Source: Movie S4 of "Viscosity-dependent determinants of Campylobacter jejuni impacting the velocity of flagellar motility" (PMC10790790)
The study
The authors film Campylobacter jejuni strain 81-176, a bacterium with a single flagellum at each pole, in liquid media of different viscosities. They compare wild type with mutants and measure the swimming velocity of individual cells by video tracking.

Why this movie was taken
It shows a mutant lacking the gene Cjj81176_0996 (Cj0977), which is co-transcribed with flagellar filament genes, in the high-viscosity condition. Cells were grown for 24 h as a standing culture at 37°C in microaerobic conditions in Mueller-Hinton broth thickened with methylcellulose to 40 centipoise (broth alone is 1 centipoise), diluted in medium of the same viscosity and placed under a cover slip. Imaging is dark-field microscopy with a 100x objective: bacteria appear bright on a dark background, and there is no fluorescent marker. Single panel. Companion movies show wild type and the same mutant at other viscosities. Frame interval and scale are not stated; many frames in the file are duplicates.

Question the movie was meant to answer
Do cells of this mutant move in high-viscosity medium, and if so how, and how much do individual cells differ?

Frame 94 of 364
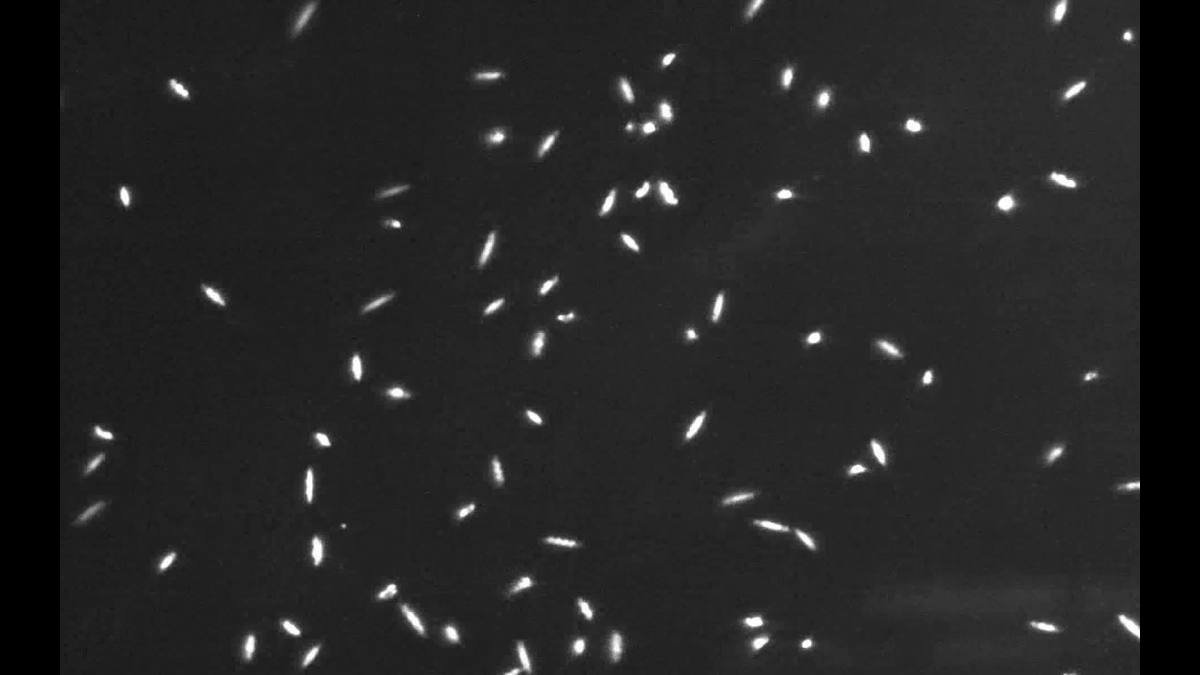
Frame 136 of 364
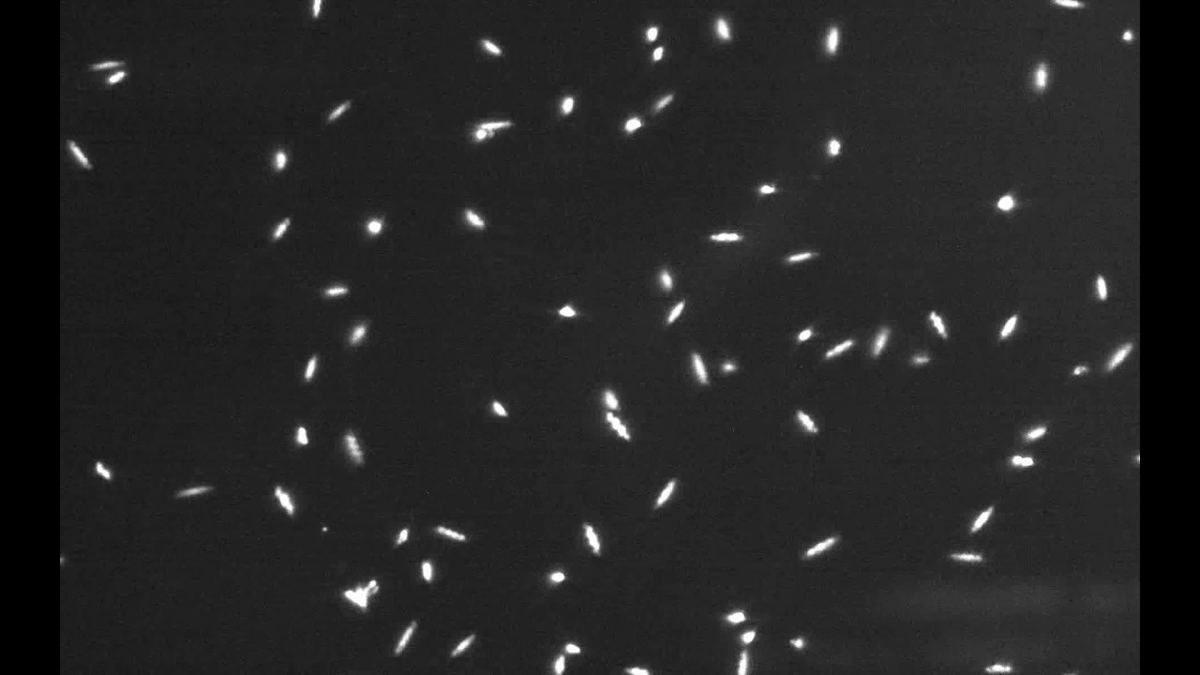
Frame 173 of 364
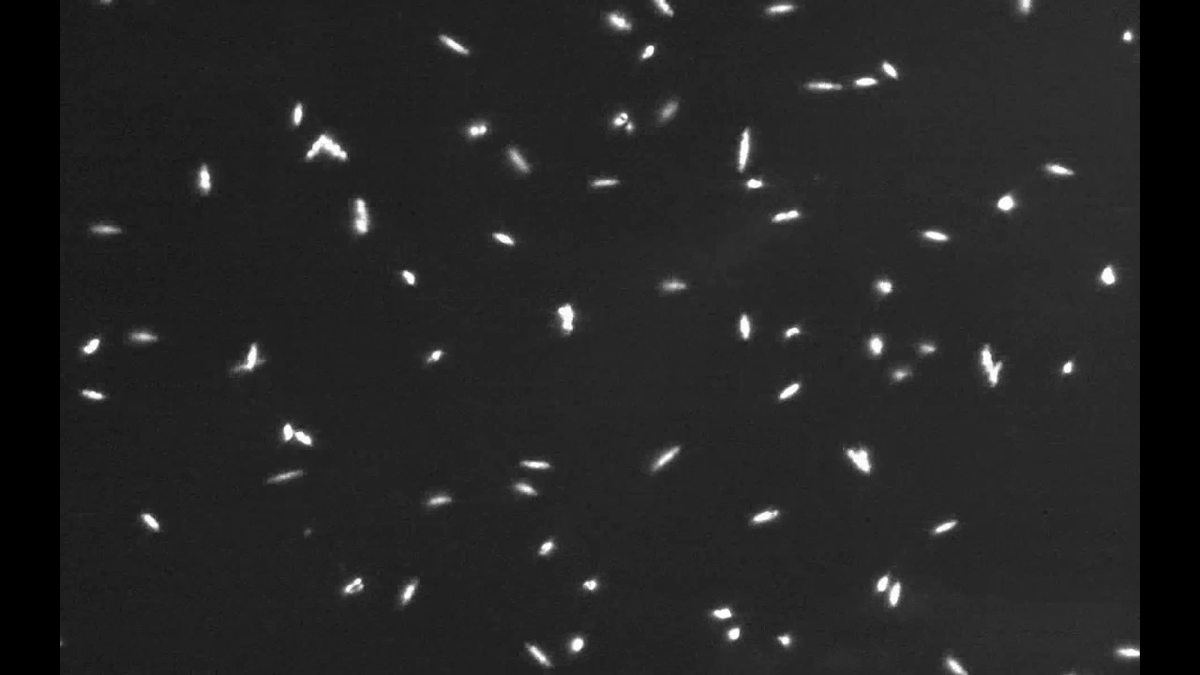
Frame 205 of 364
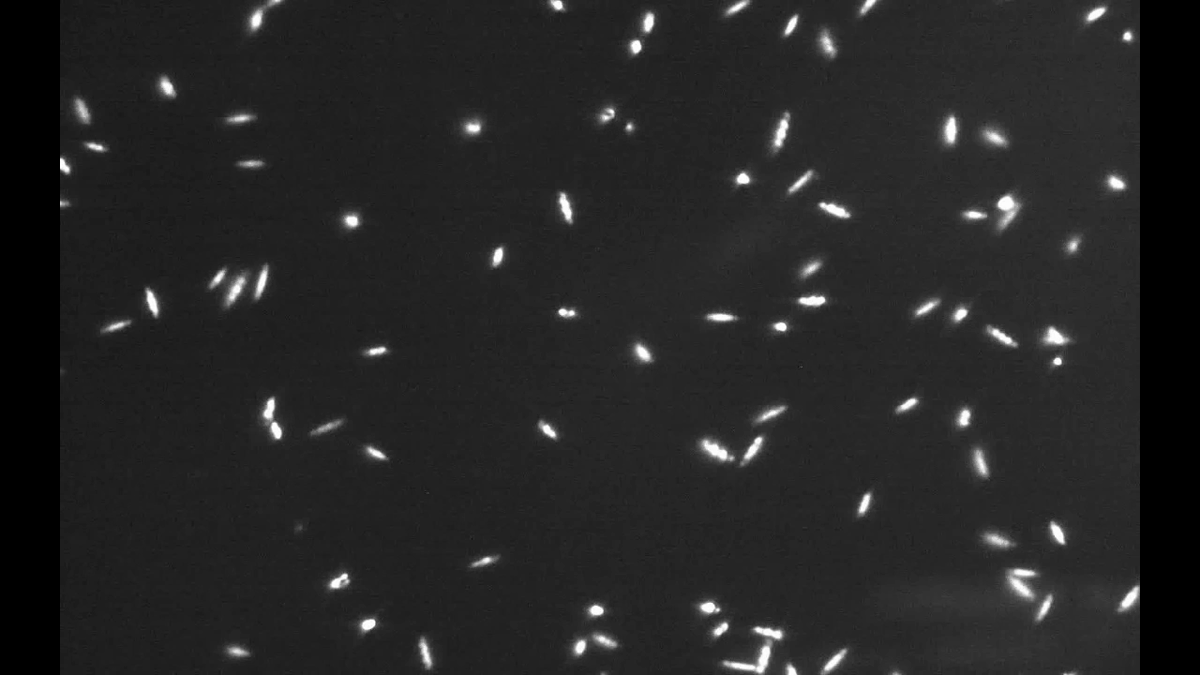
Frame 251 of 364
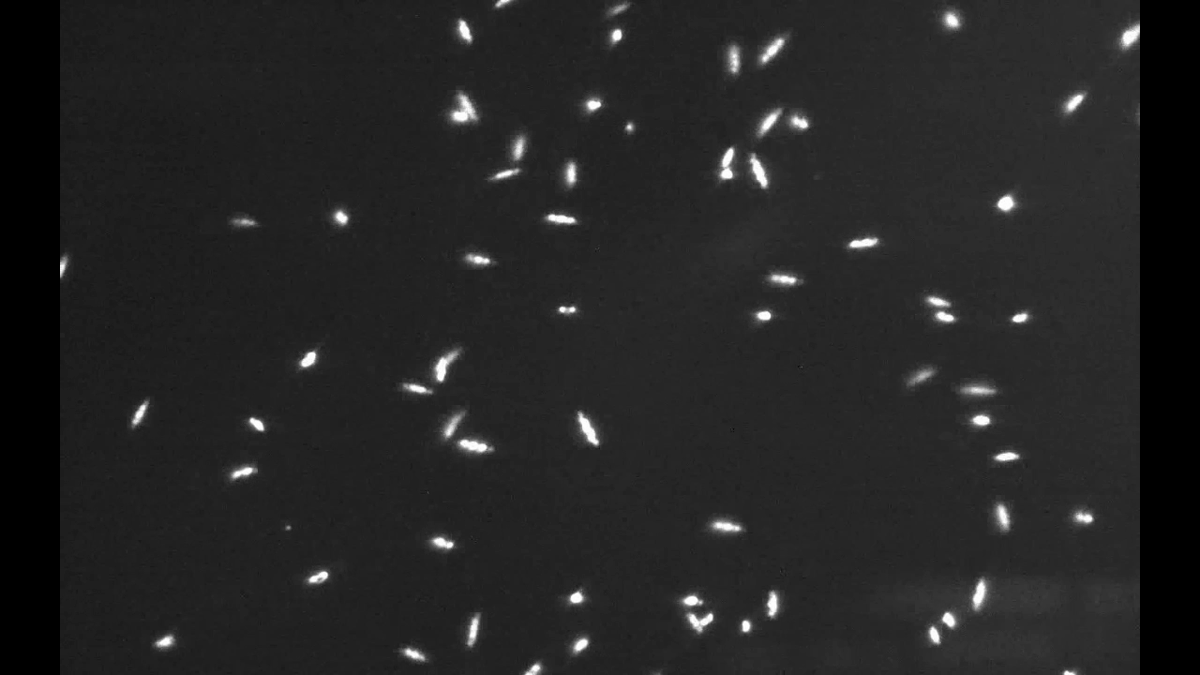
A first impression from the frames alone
One cell shuttles repeatedly with unequal speed in the two directions. The notes place reversals at about frames 113, 118, 131, 136, 149 and 158 and again up to 202, with retreats about twice as fast as advances and the body kept nearly on one line. Two equivalent poles should give similar speeds. Asymmetry could come from unequal filaments or motors, or from wrapped versus unwrapped swimming. The repeated switching also cancels most of its net travel, so mean displacement would misclassify a strongly motile cell as slow.

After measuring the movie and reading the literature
One shuttling Campylobacter swims faster in one direction
One Campylobacter cell in thick medium went back and forth five times, each time about twice as fast in one direction as in the other; the cause was not tested, because its flagella cannot be seen.

Missing first: no test here shows which pole leads, whether a filament is wrapped, or how many flagella the cell has. The cause is therefore untested.

Campylobacter jejuni carries a flagellum at each pole. In viscous medium the leading filament wraps around the body while the trailing one pushes, and a reversal swaps their roles. With equal ends, both directions should be about equally fast. The first reader noticed one cell for which they were not.

For that 1 cell the observation holds. I followed it through the unique frames from 103 to 208. All 5 rightward runs were slow (5.2-6.2 px/frame) and all 5 leftward runs fast (9.3-13.1). It reversed without turning its body, and covered 700 px to end 104 px away.

The obvious artefacts fail. Duplicated frames keep a true clock, and brightness is equal in both directions. Flow was the serious threat, because pooled steps of other cells were also faster leftward (15.3 vs 9.3). Their sideways slip puts local flow at only 0.5 px/frame, where 3.1 is needed; the method recovered an injected flow. The corrected ratio is about 1.85.

How unusual is it? A twofold change at a single reversal is common: about 20% of 93 other reversals in this movie. Repetition in a fixed direction is what stands out. One other mutant cell alternates 7.2, 10.3, 7.1, 10.7, 7.9, 10.7. Beyond that, direction locking did not exceed shuffled data in this movie (p=0.09, 39 chains), wild type (p=0.67, 23) or vidA vidB (p=0.43, 15); five VidB-overexpression chains gave p=0.016 with small ratios. At 40 cP, 37% of reversals exceed 1.6-fold in all three main strains, so there is no sign of a mutant trait.

The likeliest cause is known biology: singly flagellated C. jejuni swim about 40% slower with the filament wrapped than pushing, and 29% of wild-type cells had one flagellum in one count. But that many such cells should have produced locking in the population, which I did not find, so I put this at about one half. A pulling state, unequal motors or a wall effect remain open.

In the passages, Figs 1-2 and supplement legends examined, the source paper gives one velocity per cell. Figs 3-9 were not opened. Whether its script scores shuttling cells as slow is not stated, so that part of the first reader's claim cannot be judged.

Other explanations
1. Two full flagella, slow direction a failed-unwrapping or pulling state, which is published as slower. Against: described in an unwrapping-defective setting and would have to recur in the same direction 5 of 5 times. Untested. About 0.2.
2. Unequal motor torque or stators at the two poles, including an effect of losing vidA. Against a vidA effect: 37% of reversals exceed 1.6-fold in mutant, WT and vidA vidB alike. Unequal motors as such untested. About 0.13.
3. Wall effect, or a channel in the methylcellulose. Equal brightness gives no sign of height change, but height was not measured. About 0.1.
4. Flow, duplicate-frame timing or swapped identity: flow contradicted by the slip test and by 93 other reversals without left/right bias (median log2 0.07); timing excluded; identity unlikely. About 0.02 together.
Unlisted causes: about 0.05.

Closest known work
Nearest: PMC7332011 (opened by passage; Cohen et al. 2020, C. jejuni 81-176). Same: organism, methylcellulose, reversal by exchanging wrapped and trailing filaments, wrapped single-flagellum cells ~40% slower than pushing ones. Differs: speeds compared between cells of labelled fliI mutants; in the passages read, no alternation of speed in one reversing cell. What is left as new is only that: one unlabelled cell alternating twofold over ten runs.
PMC3228812 (opened by passage): 62% of WT cells amphitrichous, 29% monotrichous; no direction-resolved speeds read.
PMC6158295 (opened by passage): Helicobacter suis, wrapped/extended mode faster than both-extended or both-wrapped; other organism.
PMC12445086 (opened by passage): filament length in C. jejuni; no direction asymmetry in passages read.
PMC8478464 (not opened; abstract only): Vibrio cholerae pushed or pulled in viscous media.

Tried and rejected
Duplicate frames as the cause. Flow: pooled horizontal steps were faster leftward (median 15.3 vs 9.3), which goes against my reading; per-track medians are 16.3 (25 tracks) vs 14.7 (23), and the slip regression with a positive control contradicts flow. Near the cell the per-track comparison is 15.4 (5 tracks) vs 5.9 (only 1 track, possibly a fragment of the same cell), so it is too small to use; slip is the evidence there. Focus change. Population-wide direction locking: not significant in main, WT or vidA vidB; in WT the same-direction runs were no more alike than opposite ones (0.37 vs 0.36 log2). Mutant-specific asymmetry: 37% in all three strains at 40 cP. Rarity of a twofold change: about 20% of 93 other reversals in this movie change at least twofold, so only its repetition is unusual. Slow runs being longer in general: not so in this movie (median 12 vs 13 frames in separable chains). The first tracker lost fast runs; the target was measured from listed detections, partly chosen by eye.

